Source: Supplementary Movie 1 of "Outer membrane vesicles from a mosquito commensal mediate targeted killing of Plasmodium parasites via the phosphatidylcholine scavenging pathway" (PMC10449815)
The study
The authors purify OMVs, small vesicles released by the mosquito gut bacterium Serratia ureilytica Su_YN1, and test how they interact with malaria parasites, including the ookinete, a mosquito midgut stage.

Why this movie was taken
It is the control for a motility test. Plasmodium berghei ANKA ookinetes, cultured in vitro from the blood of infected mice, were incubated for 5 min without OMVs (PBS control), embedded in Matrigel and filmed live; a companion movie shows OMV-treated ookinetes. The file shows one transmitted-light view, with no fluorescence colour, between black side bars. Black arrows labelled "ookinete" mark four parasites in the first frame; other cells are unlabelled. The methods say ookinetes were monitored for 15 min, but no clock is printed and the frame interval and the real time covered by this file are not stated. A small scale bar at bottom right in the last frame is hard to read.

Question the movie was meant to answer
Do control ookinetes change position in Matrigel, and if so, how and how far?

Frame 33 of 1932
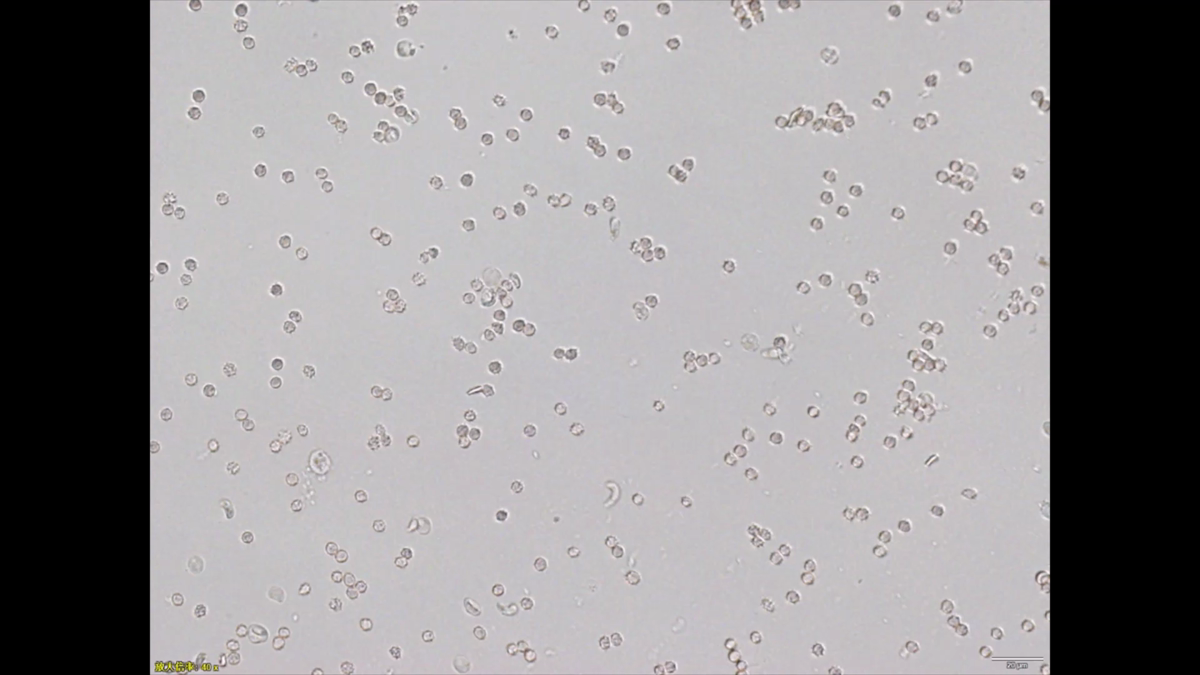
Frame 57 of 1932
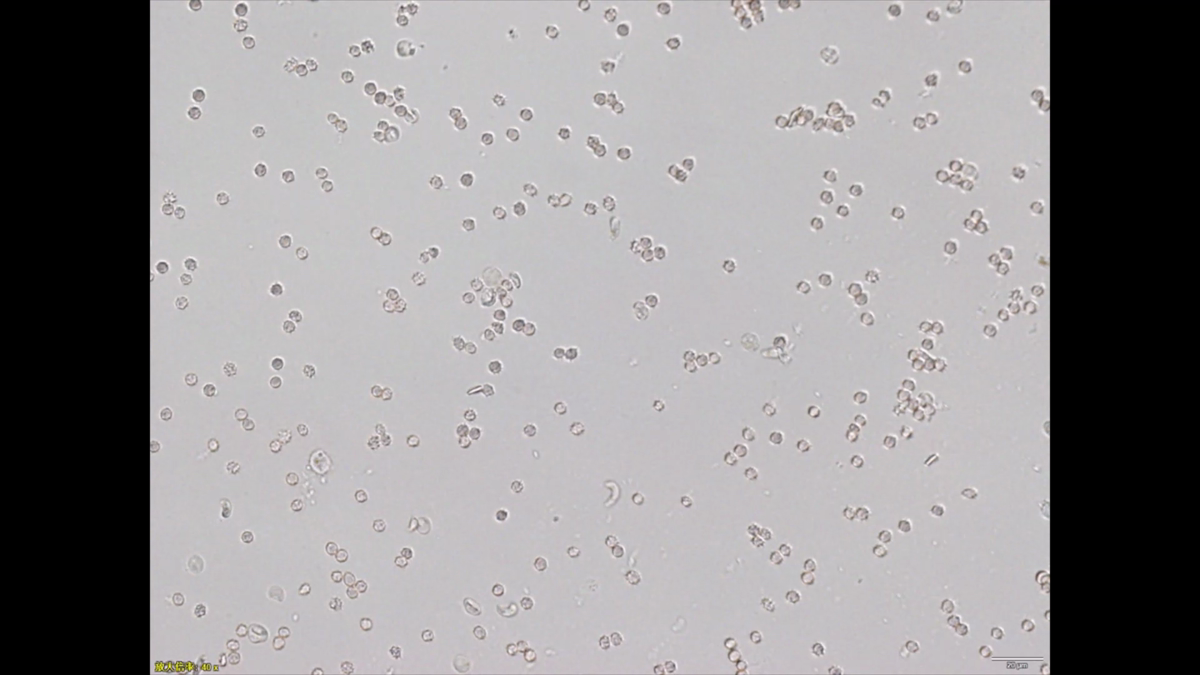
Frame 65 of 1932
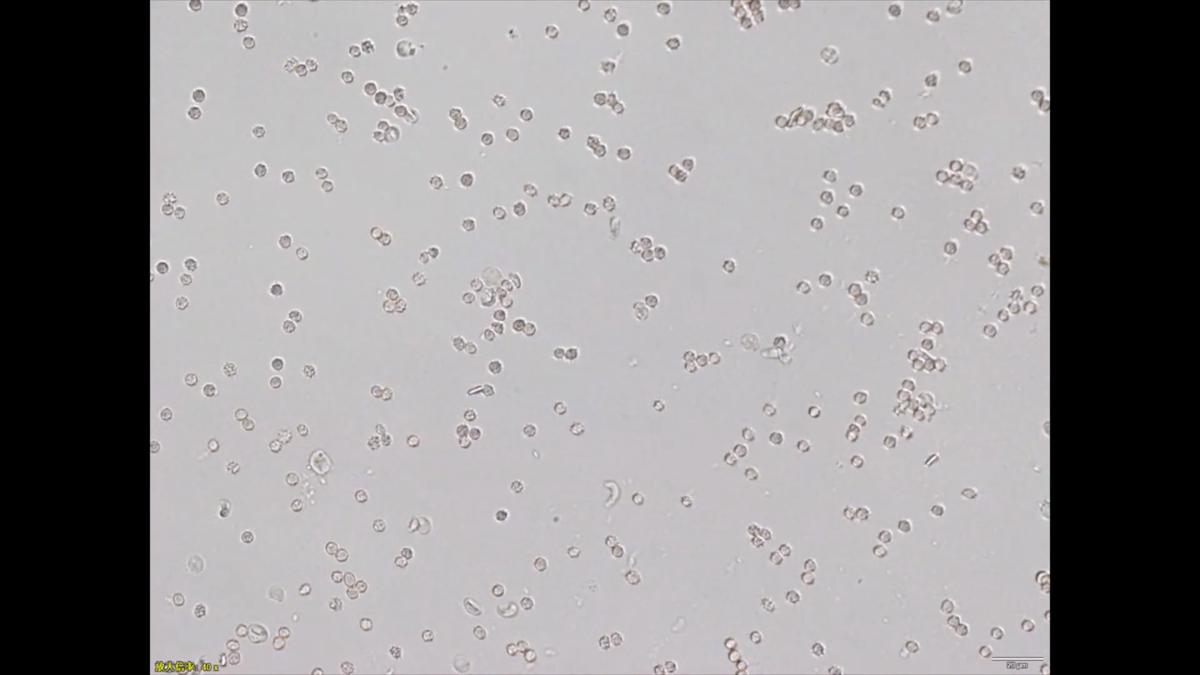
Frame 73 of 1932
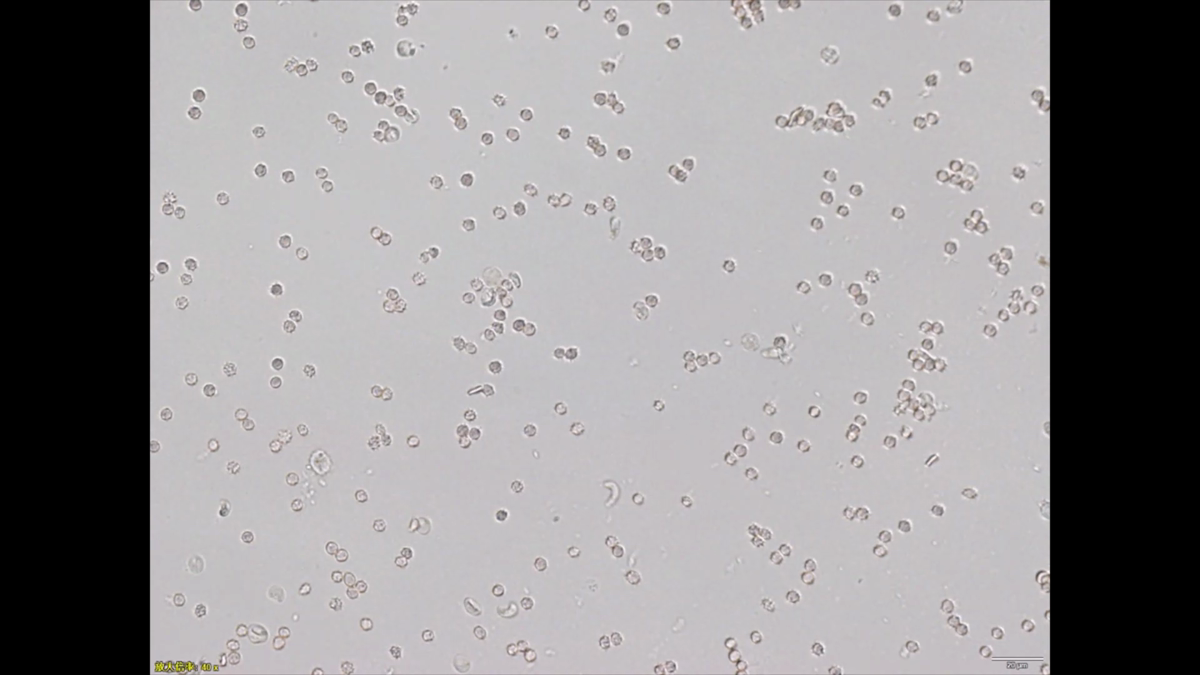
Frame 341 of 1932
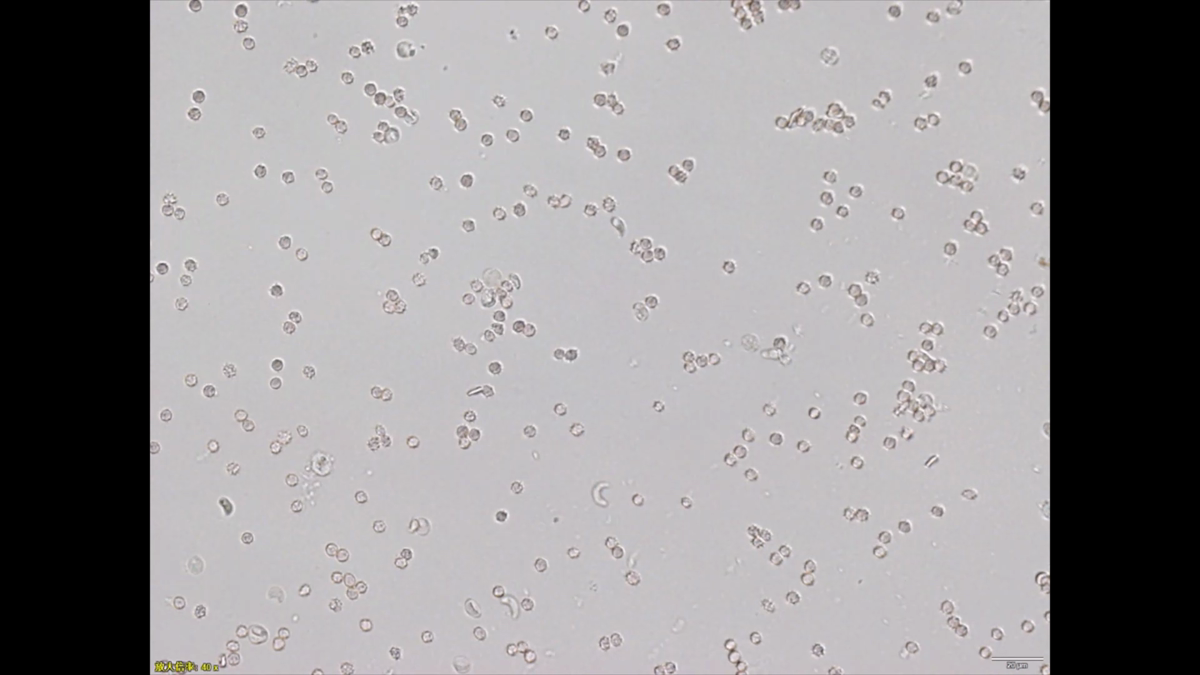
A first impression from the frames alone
One ookinete switches from a closed in-plane orbit to rolling advance, perhaps without a change in motor output. The cell completes one loop at full curvature by about frame 520 and returns within about 1 µm. Between about 600 and 1009 it slows its orbit and flattens to a near-straight profile, and from about 1100 it travels while its bulge switches sides. Half a turn moved its centre about 5 µm, so one orbit is roughly 15 µm of centre path in about 490 frames. The later advance is about 15 µm in 300 frames, which is the same order per frame. This suggests that adding roll opened the circle into a corkscrew, rather than the motor switching on. A zero-displacement cell would then be misread as immotile in a displacement-only assay, which matters for scoring an OMV effect. Stationary rotation is already described for ookinetes; the less familiar part is watching one cell convert.

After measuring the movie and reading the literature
A malaria ookinete circles, stalls, then corkscrews away
One of four marked untreated mosquito-stage malaria parasites glided once round a tight circle, slid straight for a short way, almost stopped for about 300 frames, and then corkscrewed away, so a start-to-end distance taken over the circle alone would miss its movement.

Ookinetes glide by pushing an internal motor against their surroundings; curved and twisting, they usually trace a helix in gel. The question was whether one control ookinete converts from a closed circle to a rolling advance without its motor changing. The cause cannot be tested here: there is no depth information, motor readout or stated frame interval.

The movement is real, in 1 of 4 marked control cells. Over frames 33-501 the crescent turns once in the image plane. Its centre follows a circle of radius 2.15 µm and returns to within 0.76 µm, while an erythrocyte barely moves. Sliding along its own arc would need about 0.058 µm per frame (inferred).

From 600 to 700 the turning stops, the profile flattens and the cell slides 3.4 µm nearly straight at its orbit speed. This favours the first reader: the circle opened without loss of speed. From about 710 to 1000, however, the centre almost stops, at 0.007-0.009 µm per frame. The thick, leading end stays put while the thin end swings; edge sharpness is steady, though a small brightness change leaves a slight depth move possible. The bulge has changed sides by 1041-1081. The cell then advances at 0.064-0.065 µm per frame (1130-1300), turning over once in about 180 frames and 10 µm, and slows again after 1300.

So the motion, the similar order of rates, and the point that zero displacement need not mean immotility all stand. "No change in motor output" does not: forward movement fell about 4-5 fold and recovered 7-10 fold. A pause in grip or propulsion, or trapping in gel, could explain it; these are not separated. Also against a simple zero-pitch helix, the orbit took over twice as long as the later roll.

Two other control cells stayed nearly in place before travelling, at different times; one of these rests on frames by eye, and neither drew a clean circle. In the OMV movie 0 of 3 marked ookinetes turned or travelled, so misread circling does not explain the treatment effect in these movies.

The paper already draws this path: Fig. 3d shows Ookinete 1# making a closed loop and then a wavy track, without discussion in the passages read. The nearest opened paper, Kan et al., reports helix radius 2.2 µm and pitch 12.6 µm in Matrigel and cites stationary rotation and spiralling. Ookinetes circle on soft gels and move more directionally on stiff ones, and a single Toxoplasma cell can switch gliding modes. What remains new is the sequence in one cell; the key 2004 study was not read. I score it a new case of a known kind, of modest interest.

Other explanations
1. Motor or adhesion pause and restart (about 45% as cause of the stall; compatible with the main reading). For: near-zero translation, thick end held, burst-like speed later. Against: the body still tilts and turns over.
2. Physical trapping, or gel locally soft or still setting (about 30%). For: cells B and C also stay nearly in place before travelling; soft gels give circular ookinete paths. Against: departures differ (about 930 C, 1050 A, 1300-1400 B; D from about 330-360).
3. Movement in depth during the stall (about 15-20%). For: shortened projection at 720-850 and a small brightness change there (maximum up, minimum down by about 10 grey levels). Against: steady edge sharpness, a measure that does fall at 1130-1300, and the thick end stays put. A small vertical move is not excluded.
4. Early loop is a steep helix seen down its axis (about 10%). For: loop radius equals helix radius. Against: in focus and in profile for more than 400 frames. Needs 3D imaging; not run.
5. Cell unbends rather than rolls at 600-700 (about 30% for that step). For: the thin tail straightens in view. Against: curvature returns on the other side later.
6. Drift, splice or flow (under 2%): erythrocytes still, tracks continuous.

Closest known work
Nearest: PMC4286792 (Kan et al. 2014), opened, a check: P. berghei ookinetes in Matrigel tracked in 3D; radius 2.2 µm, pitch 12.6 µm, period 1.6 min; cites Vlachou et al. 2004 for stationary rotation, directional spiralling and straight segments. Same: stage, gel, helix size. Differs: passages read do not show one cell going closed loop, stall, helix. Left as new: that sequence in 1 cell. Vlachou 2004 was not found or opened and may show single-cell switching.
PMC8033522 (2021), opened, a check: ookinetes circle on soft hydrogels and move more directionally on stiff ones. Differs: between substrates, not one cell in one gel.
PMC2742896 (2009), opened, a check: forward and rotational motion measured separately in Matrigel; rounded pdeδ ookinetes rotate on the spot, motor apparently active. Differs: mutant, spin rather than orbit.
PMC11631758 (2024), opened, a check: a single Toxoplasma cell switches gliding modes within minutes. Differs: another parasite.
PMC3402405, opened, a check: IMC1h mutant ookinetes lose helical gliding. PMC8296654, opened, a check: spiral turns counted.

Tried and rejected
First segmentation lost the cell's tail at 1230-1310; a gradient-based mask fixed this. Automatic bulge angle after 1000 is noisy, so bulge side was read from frames. Automatic tracks of B (jumps early) and D (no lock before about 720) are unreliable, so B and D rest on frame views. A check failed on memory. My first draft said the circle was not opened by flattening because rolling began in the stall; the 600-700 data go against that and it is withdrawn. "Circling cells were misread as immotile in the OMV arm" was tested and rejected for 3 of 3 marked cells: E and F keep match scores 0.83-0.96 with 0-2 px shifts; G shifts at most 2 px with weaker scores (0.57-0.81); control cell A falls below 0.45 by frame 237.

